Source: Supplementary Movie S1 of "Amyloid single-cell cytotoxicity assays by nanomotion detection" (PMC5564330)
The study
The authors attach a few human dopaminergic neuroblastoma cells (line M17) to a poly-L-lysine-coated atomic force microscope cantilever. They record the cantilever's tiny fluctuations as a readout of cell activity, and use this to test how cells respond to different forms of extracellular alpha-synuclein, a protein linked to Parkinson's disease.

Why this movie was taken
Time-lapse optical images were recorded alongside the nanomotion signal to check cell attachment and health and to follow micrometre-scale movements. The text cites this movie with the basal recordings, so it appears to be the control without added alpha-synuclein; the caption does not state the treatment. Single phase-contrast view, 40x objective, no fluorescent marker. The grey triangular structure is the cantilever; the cells sit near its apex. Cells were kept at 37 °C in growth medium. The methods give one image every 20 s, but no clock or scale bar is printed and the movie's total duration is not stated. The file repeats each image about five times.

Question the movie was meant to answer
What do the attached cells do on the cantilever over time, in position, shape and contact with each other?

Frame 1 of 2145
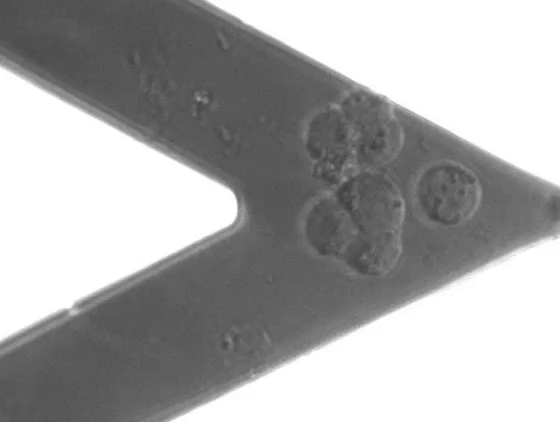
The M17 neuroblastoma cells are alive-looking but only weakly spread, held on a cantilever that serves as both their substrate and their motion sensor. The positively charged poly-L-lysine coat binds the negatively charged cell surface, so cells can stick before they build integrin-based adhesions. In adherent cells generally, actin polymerisation, myosin contraction and organelle transport, all fuelled by ATP, keep the cortex and membrane moving; the assay assumes that such forces bend the lever, most effectively near its free end. This appears to be the basal recording, so it should show how untreated cells move, change shape and touch one another before alpha-synuclein is considered.

About six cells sit near the apex. Two adhere closely in one group, three press together in another along flattened shared borders, and a granular, knobbly body, perhaps a blebbing or damaged cell, lies between the groups. One cell stands alone nearest the tip, almost circular with dark granules or vacuoles inside. The rounded outlines, phase halos and lack of obvious neurites or lamellipodia suggest that cortical tension still outweighs spreading, probably because attachment is recent. Smooth, intact outlines argue against widespread death, though a single image cannot show activity. Small granular patches on the arms are probably cell remnants.

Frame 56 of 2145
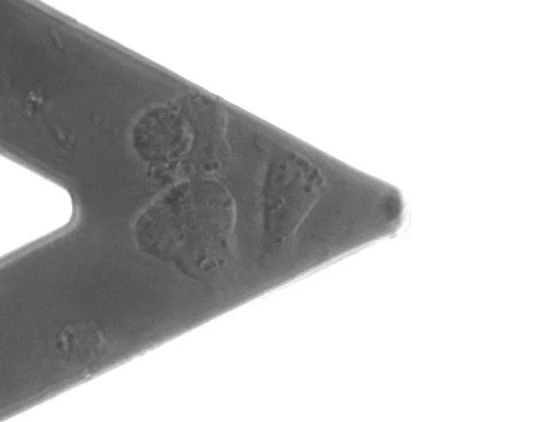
The M17 cells are switching from rounded attachment to active spreading, which supports the earlier guess that they had only recently settled. The lone cell nearest the tip stays circular at first, then flattens on one side, elongates across the lever and ends as a thin, angular triangle. Its halo fades as it thins. Actin polymerisation is probably pushing the edge out while new integrin adhesions hold the corners and myosin tension straightens the sides between them.

The three-cell group widens and its inner borders fade under a shared outline. Compaction and overlap of flattening cells would explain this better than fusion. In the pair, the cell by the lever edge thins to a faint sheet while its partner stays round, so spreading is not synchronous. The granular body persists between the groups.

At 20 s per image this would take only about four minutes, which is fast, so the true interval may be longer. The late shift of the whole lever is repositioning, not migration.

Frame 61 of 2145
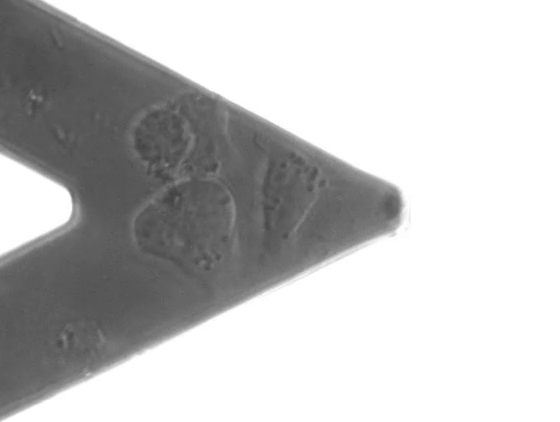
The M17 cells change little here, so the spreading of the last interval has slowed rather than run on. The cell nearest the tip keeps its angular outline, with dark granules mostly beneath the margin facing the lever's edge and tip and clearer cytoplasm between them. The granules are probably lysosomes, lipid droplets or small vacuoles, lying nearly in one layer because the cell is now flat. Its straight tip-facing side suggests contractile actin strung between adhered corners.

The neighbouring group keeps a continuous rim, with several granules still gathered at the pole away from the pair. The internal borders are very hard to follow, which still fits overlapping thin cells but does not establish fusion. The pair's inner cell remains round and granular beside its sheet-like partner, so spreading is still uneven.

Because images are repeated, this is probably a single time point. The granules look crisper mainly because the image is clearer than just after the lever was repositioned, so further thinning cannot be claimed.

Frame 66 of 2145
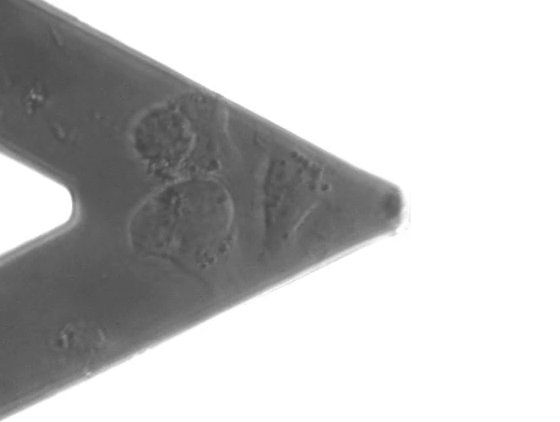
The cells hold their footprints while their contents rearrange, so internal movement is now outpacing changes in outline. In the cell nearest the tip, the separated granules shift by about their own width and regroup, with one pair staying at the tip-facing corner. Motor transport along microtubules, or cytoplasm dragged by cortical contraction, could do this. Its straight tip-facing margin shortens and loses contrast at that corner, probably because the edge there is thinning or relaxing.

The neighbouring group spreads slightly away from the tip and its rim fades, as expected for flattening. Granules now string along its tip-facing margin, and others form an irregular band through the middle. That band may mark the seam between two overlapping cells, which would weaken the case for fusion. A thin line running from the group toward the lever's edge is clearer, probably a flat lamella border.

The pair's inner cell remains round and granular. Slight focus drift could contribute to the contrast changes, but not to the granules' changed arrangement.

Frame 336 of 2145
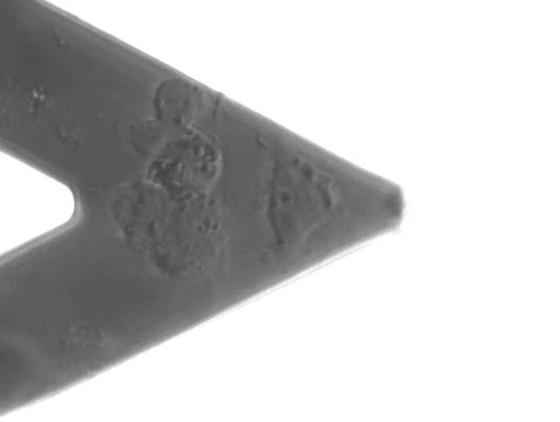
The M17 cells have moved from spreading in place to remodelling their contacts. The pair's inner cell stays round at first, then loses its smooth outline and shifts by roughly half its width toward the larger group, ending pressed against or partly over it. Its partner first extends a granule-bearing sheet toward the tip cell, then pulls it back, leaving a pale rounded lobe by the lever edge and a fine strand still anchored there, probably a retraction fibre. Myosin contraction combined with release of weak adhesions could explain both; cadherin-type contacts may help draw the inner cell across.

The larger group loses its smooth rim as it spreads, then shows a seam between two lobes before the border blurs again, favouring overlapping cells over fusion. The tip cell keeps its triangular footprint while granules cluster near its tip-facing corner and the once-straight margin curves, suggesting local changes in tension. A second pale lobe beside the moving cell could be a bleb or thin lamella. At 20 s per image this spans about 18 minutes.

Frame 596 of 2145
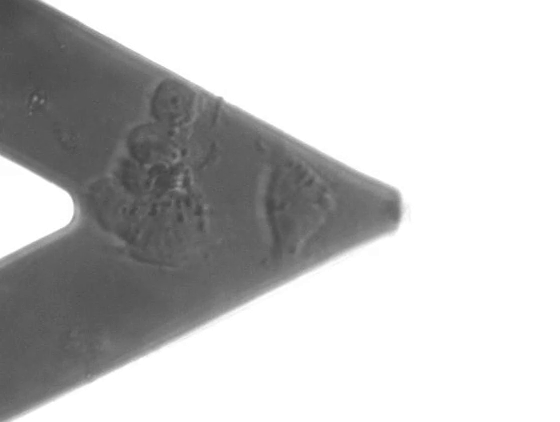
The clustered M17 cells are contracting on their tip-facing side and spreading toward the lever's fork, so the whole group shifts its footprint rather than simply flattening. The round inner cell first squares off, with a straight tip-facing edge, and leaves a short curved strand behind, probably a retraction fibre or membrane remnant. Myosin-driven retraction paired with protrusion on the opposite side would explain this. Later its circular outline is hard to follow and its material looks like a folded, granular knot against the larger group. Focus slips over the same period, so a thick cell seen out of focus is as likely as a real collapse. The second pale lobe persists and gains a firm outline, which makes a transient bleb unlikely.

In the larger group, granules appear in rows fanning out from the knot, possibly along microtubules or tensed actin bundles, although defocus could also draw granules into streaks. The tip cell stays put, but its group-facing margin becomes a smooth arc with a bright halo, suggesting a thicker, contractile edge. Its granules regroup at the tip-facing corner, then spread along the side facing the lever's near edge. At 20 s per image this spans about 17 minutes.

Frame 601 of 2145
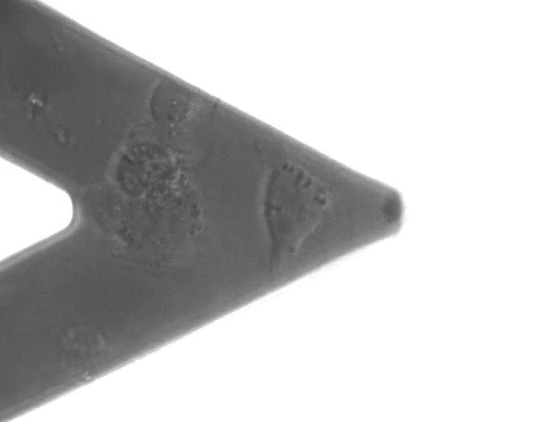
The M17 cells probably changed little here. The tip cell keeps its footprint, its curved group-facing margin and the same arc of granules along the sides facing the lever's edge and tip, so its adhesions and internal layout are holding. A focus change, which also sharpens the lever's tip, explains its crisper granules.

The cluster looks quite different, with a rounded, densely granular cell now lying over or against the larger group where a folded knot appeared before. Rapid re-rounding by cortical contraction is possible, but one image interval is very short for it. A thick cell seen at another height is likelier, so the inner cell probably kept its rounded form all along. The fanned granule rows are no longer clear either, which weakens the case for cytoskeletal tracks. The lobes and strands fade but stay faintly traceable, so their dimming is not evidence of retraction.

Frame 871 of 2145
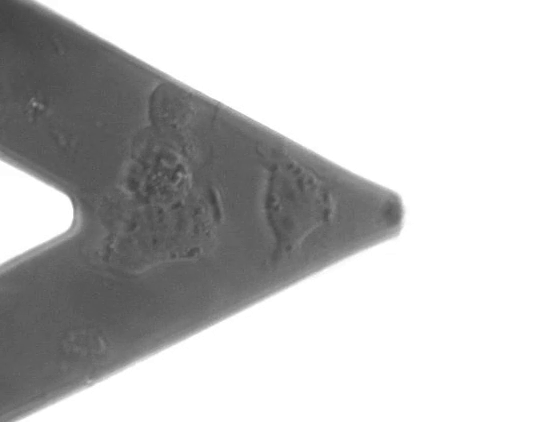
The clustered M17 cells are sorting into a compact, thick cell and a thinner, spread sheet. The granular cell stays rounded but tightens to a smaller outline and shifts slightly toward the tip, probably by cortical contraction. Its persistence through the interval supports one thick cell rather than a folded knot. The neighbouring group broadens toward the tip, reversing its earlier retraction there, while its granules scatter and some reach the outer corners. A dark curved ridge forms along its tip-facing side by mid-interval and stays. A membrane ruffle usually folds back within minutes, so this is more likely a lasting fold or thickened, tensed edge. Clear lobes still link the rounded cell to the cell by the lever edge.

The tip cell keeps its arched margin, so its anchorage holds, but granules reshuffle along its sides. Late on, its tip-facing corner pushes out briefly and the adjoining margin bows inward, consistent with local protrusion beside a contractile edge between anchors. At 20 s per image this spans about 18 minutes.

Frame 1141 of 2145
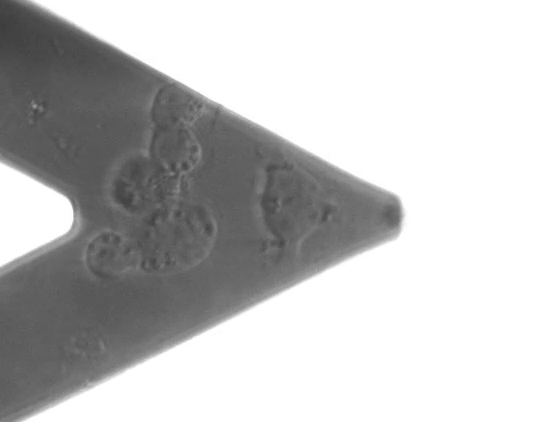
The clustered M17 cells round up and separate into individual lobes, reversing much of their spreading. The broad sheet pinches into a large round cell and a smaller one nearer the fork, joined by a narrow neck. That favours overlapping cells over fusion, although the smaller lobe could still be a protrusion. Rising cortical tension with loosening adhesions would explain this, and the curved ridge merges into the large cell's retracting margin. The pale lobe behind the edge cell becomes a sharply bounded body rimmed with granules, so it is probably a cell, not the linking lamella I suggested. The granular cell bulges toward the fork.

Meanwhile the large cell sends a granule-bearing process toward the tip cell. Granules leave its tip-facing corner, jostle back and forth in the gap for several minutes, then advance to the tip cell's margin, reaching it about 12 minutes after they first emerged. A thin line still joins them to the large cell; it fades but stays traceable. A neurite-like process or a nanotube would both fit, and related SH-SY5Y neuroblastoma cells do form nanotubes that carry particles [PMC5322400]. Cytoplasmic continuity and transfer into the tip cell are unproven here. The tip cell remains anchored. At 20 s per image this spans about 18 minutes.

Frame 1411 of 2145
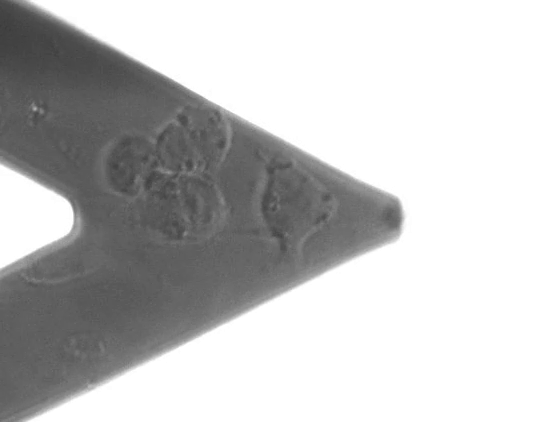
One M17 cell leaves the cluster while the others pull together. The small lobe near the fork first sends a thin lamella along the inner edge of the adjacent arm, then follows it, shifting by about its own width and flattening within about a minute. It carries its granules outward, and a narrow neck to the large cell thins and parts about a minute later. What remains is a very thin, crescent-edged cell that stays on the arm. Actin-driven protrusion followed by release of its cell-cell contact would explain this; a pinched-off cell fragment is possible, since no nucleus is resolved. Its departure confirms that the earlier sheet held at least two bodies rather than one fused cell.

The rest form a compact cluster of four lobes. The large cell retracts toward its neighbours, while the granular cell bulges out from the group. The edge cell spreads tipward behind a sharp, straight margin, then settles beside its partner with a rounded border. Myosin contraction with cell-cell adhesion could drive this compaction.

The tip cell stays anchored and its tip-facing margin broadens around nearby granules. The fine line to the large cell persists, which favours a lasting tether without proving continuity. At 20 s per image this spans about 18 minutes.

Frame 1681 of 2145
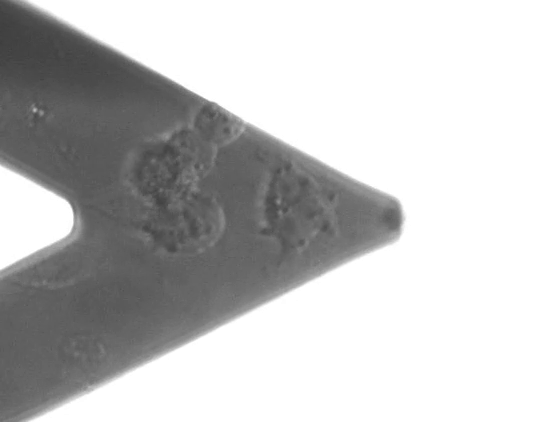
The clustered M17 cells keep their contacts but narrow them, turning the compact group into a bent chain of lobes. The change starts with the edge pair: its broad shared outline pinches in within about six minutes, leaving a round cell against the lever's edge and a smaller partner, which supports two closely apposed cells. The granular cell then draws in toward that partner, and their border becomes hard to follow under crowded granules. The large cell keeps a smooth, thick tip-facing margin, while its junction with the others narrows late on. Cortical myosin tension, with adhesion retained at the contacts, would explain this. Fine lines from the large cell toward the fork are probably retraction fibres.

The tip cell stays anchored, but its granules disperse from the margins and its tip-side outline turns jagged. The fine line to the large cell lasts past mid-interval, then disappears first on the large cell's side and shortens toward the tip cell, where a small dark stub stays at the group-facing margin. This suggests that the tether broke or thinned beyond view near the large cell and the rest drew up against the tip cell. At 20 s per image this spans about 18 minutes.

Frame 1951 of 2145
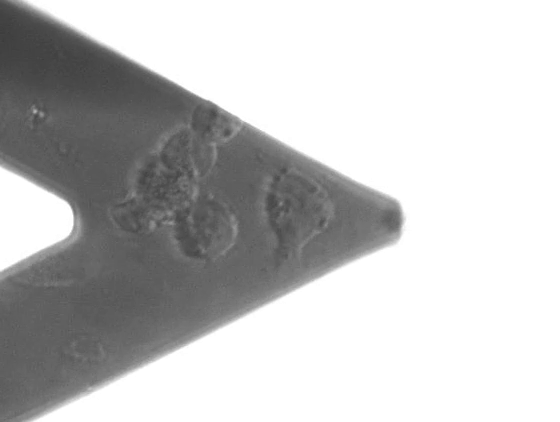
The clustered M17 cells spread toward the fork and then pull apart within the group, while still touching. Early on, the stub that the fine line left on the tip cell rounds into a granular knob, detaches, and crosses the gap to the large cell, gathering speed and merging into its margin within about two minutes. Directed return to the cell that sent out the process suggests recoil of a still-tethered process tip, even though the thread is too thin to see; a loose cell fragment drifting across is less likely. The granules that earlier reached the tip cell may therefore never have entered it.

The large cell broadens, with granules packed in its fork-side half and a clear, smooth tip-facing half. It then stretches toward the fork, granules filling the strip between its fine lines. Cells can re-spread along retraction fibres, so this probably combines actin protrusion with tension between anchors. Within minutes that extension becomes a knobbly, granular lobe attached to the granular cell, while the large cell rounds up tipward and keeps only a narrow contact. A second, overlapping cell emerging would explain this, but a contracted protrusion could too; no mitotic rounding or chromosome plate supports division. The edge cell's partner also gains a seam between granular and pale lobes, suggesting overlap or a lamella.

The tip cell stays anchored, and its jagged tip-side margin smooths into an arc while a tapered tail persists toward the far edge. At 20 s per image this spans about 18 minutes.

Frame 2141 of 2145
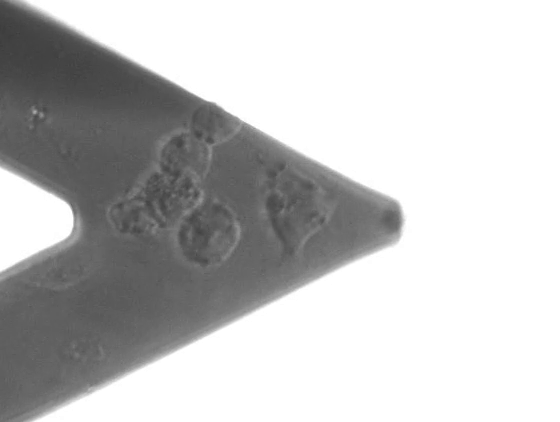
The clustered M17 cells finish the interval rounding up individually, so cortical tension now dominates over spreading while point-like contacts hold the chain together. The large cell's dark, granular side against its neighbour is drawn in, and by the end it is nearly circular and barely touches the granular cell. Myosin contraction with loss of adhesion could explain this; early mitotic rounding is possible, but no chromosome plate is visible. The edge cell's partner loses its seam by mid-interval and becomes one smooth round body that still has a granular half and a clear half, so the pale lobe was more likely part of the same cell than an overlapping one. The granular cell compacts, and the knobbly lobe toward the fork stays distinct.

The tip cell keeps its anchored tail but probes with its tip-side margin. Around mid-interval a thin lamella and a granule-tipped process push out and are withdrawn within about two minutes, and late on granules bead out toward the lever's edge beside a bright bleb-like bulge that also goes. Such cycles of protrusion and retraction move the margin without moving the cell. The thin cell on the arm stays apart from the cluster and still holds granules. At 20 s per image this spans about 13 minutes: shapes and contacts keep changing, with little net migration.

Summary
Attached M17 cells can load the cantilever through the balance between actin-driven spreading, adhesion and myosin tension, along with internal transport. These molecules are inferred, since nothing is labelled. Times assume 20 s per image and five copies of each, about 143 minutes in total.

The cells began rounded and weakly spread (frame 1). By about 4 minutes (frame 66) the tip cell had become a thin triangle and the neighbouring group had flattened; the spreading runs on smoothly from image to image, so there is no sign of a gap, though the true interval could be longer. Around 40 minutes (frame 601) a thick granular cell lay over or against a thin sheet. The sheet then drew back into lobes, and at about 79-81 minutes (frames 1181-1213) the smallest lobe crawled onto the adjacent arm and broke its contact. By about 94 minutes (frame 1411) the remaining cluster was compact. It later loosened into a bent chain, ending at about 143 minutes with several nearly circular cells joined by small contacts (frame 2141). The tip cell stayed anchored throughout while its margins and granules were remodelled.

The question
The movie answers this partly. Position: the tip cell stayed in place after spreading, and the cluster rearranged near the apex with little net migration, except for one thin cell that left it (frames 66, 601, 1181-1213, 2141). Shape: the cells flattened, then several rounded again (frames 1, 66, 2141), so spreading is reversible. Contacts: most clustered cells kept touching, but the contacts widened, overlapped and narrowed (frames 601, 1411, 2141); one parted completely.

Overlap hides some borders, so individual cells cannot all be followed and fusion is not formally excluded, although the later separation argues against it. The lever signal is not shown, and the control status and timing are inferred. In the paper's other two cantilever movies, whose treatments are not given here, cells stay mostly rounded, and in one they finally swell and break up. Neither happens here, which fits a healthy control without proving it.

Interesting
1. Clustered cells rounded up again while the tip cell and the cell that left for the arm stayed flat. Cell-cell contact may raise cortical tension or compete with adhesion to the lever; light stress or early mitosis are alternatives. The difference is clear, the cause uncertain. Test with isolated and clustered cells, myosin or cadherin inhibition, a DNA dye and reduced light.

2. The large cell sent granules along a fine process to the tip cell (frames 921-1101), and the line lasted until about frame 1590, roughly half an hour. Its remnant then left the tip cell as a granular knob and returned to the large cell in about two minutes (frames 1693-1725). This looks more like an exploratory process that touched, held and recoiled than a channel that delivered cargo, although related SH-SY5Y cells do pass particles through nanotubes [PMC5322400]. Confidence in the outgoing and returning movement is high; continuity and transfer are unproven. Test with two differently labelled populations, membrane and tubulin dyes, and confocal imaging.

3. The small fork-side lobe left the cluster, shifting by about its own width in roughly a minute with its granules, and stayed thin on the arm to the end. Its origin is clear; whether it is a whole cell or a fragment is not, because no nucleus is resolved. A body moving away from the free end should also change how strongly it bends the lever. Test with nuclear and membrane labels and single-cell tracking alongside nanomotion.

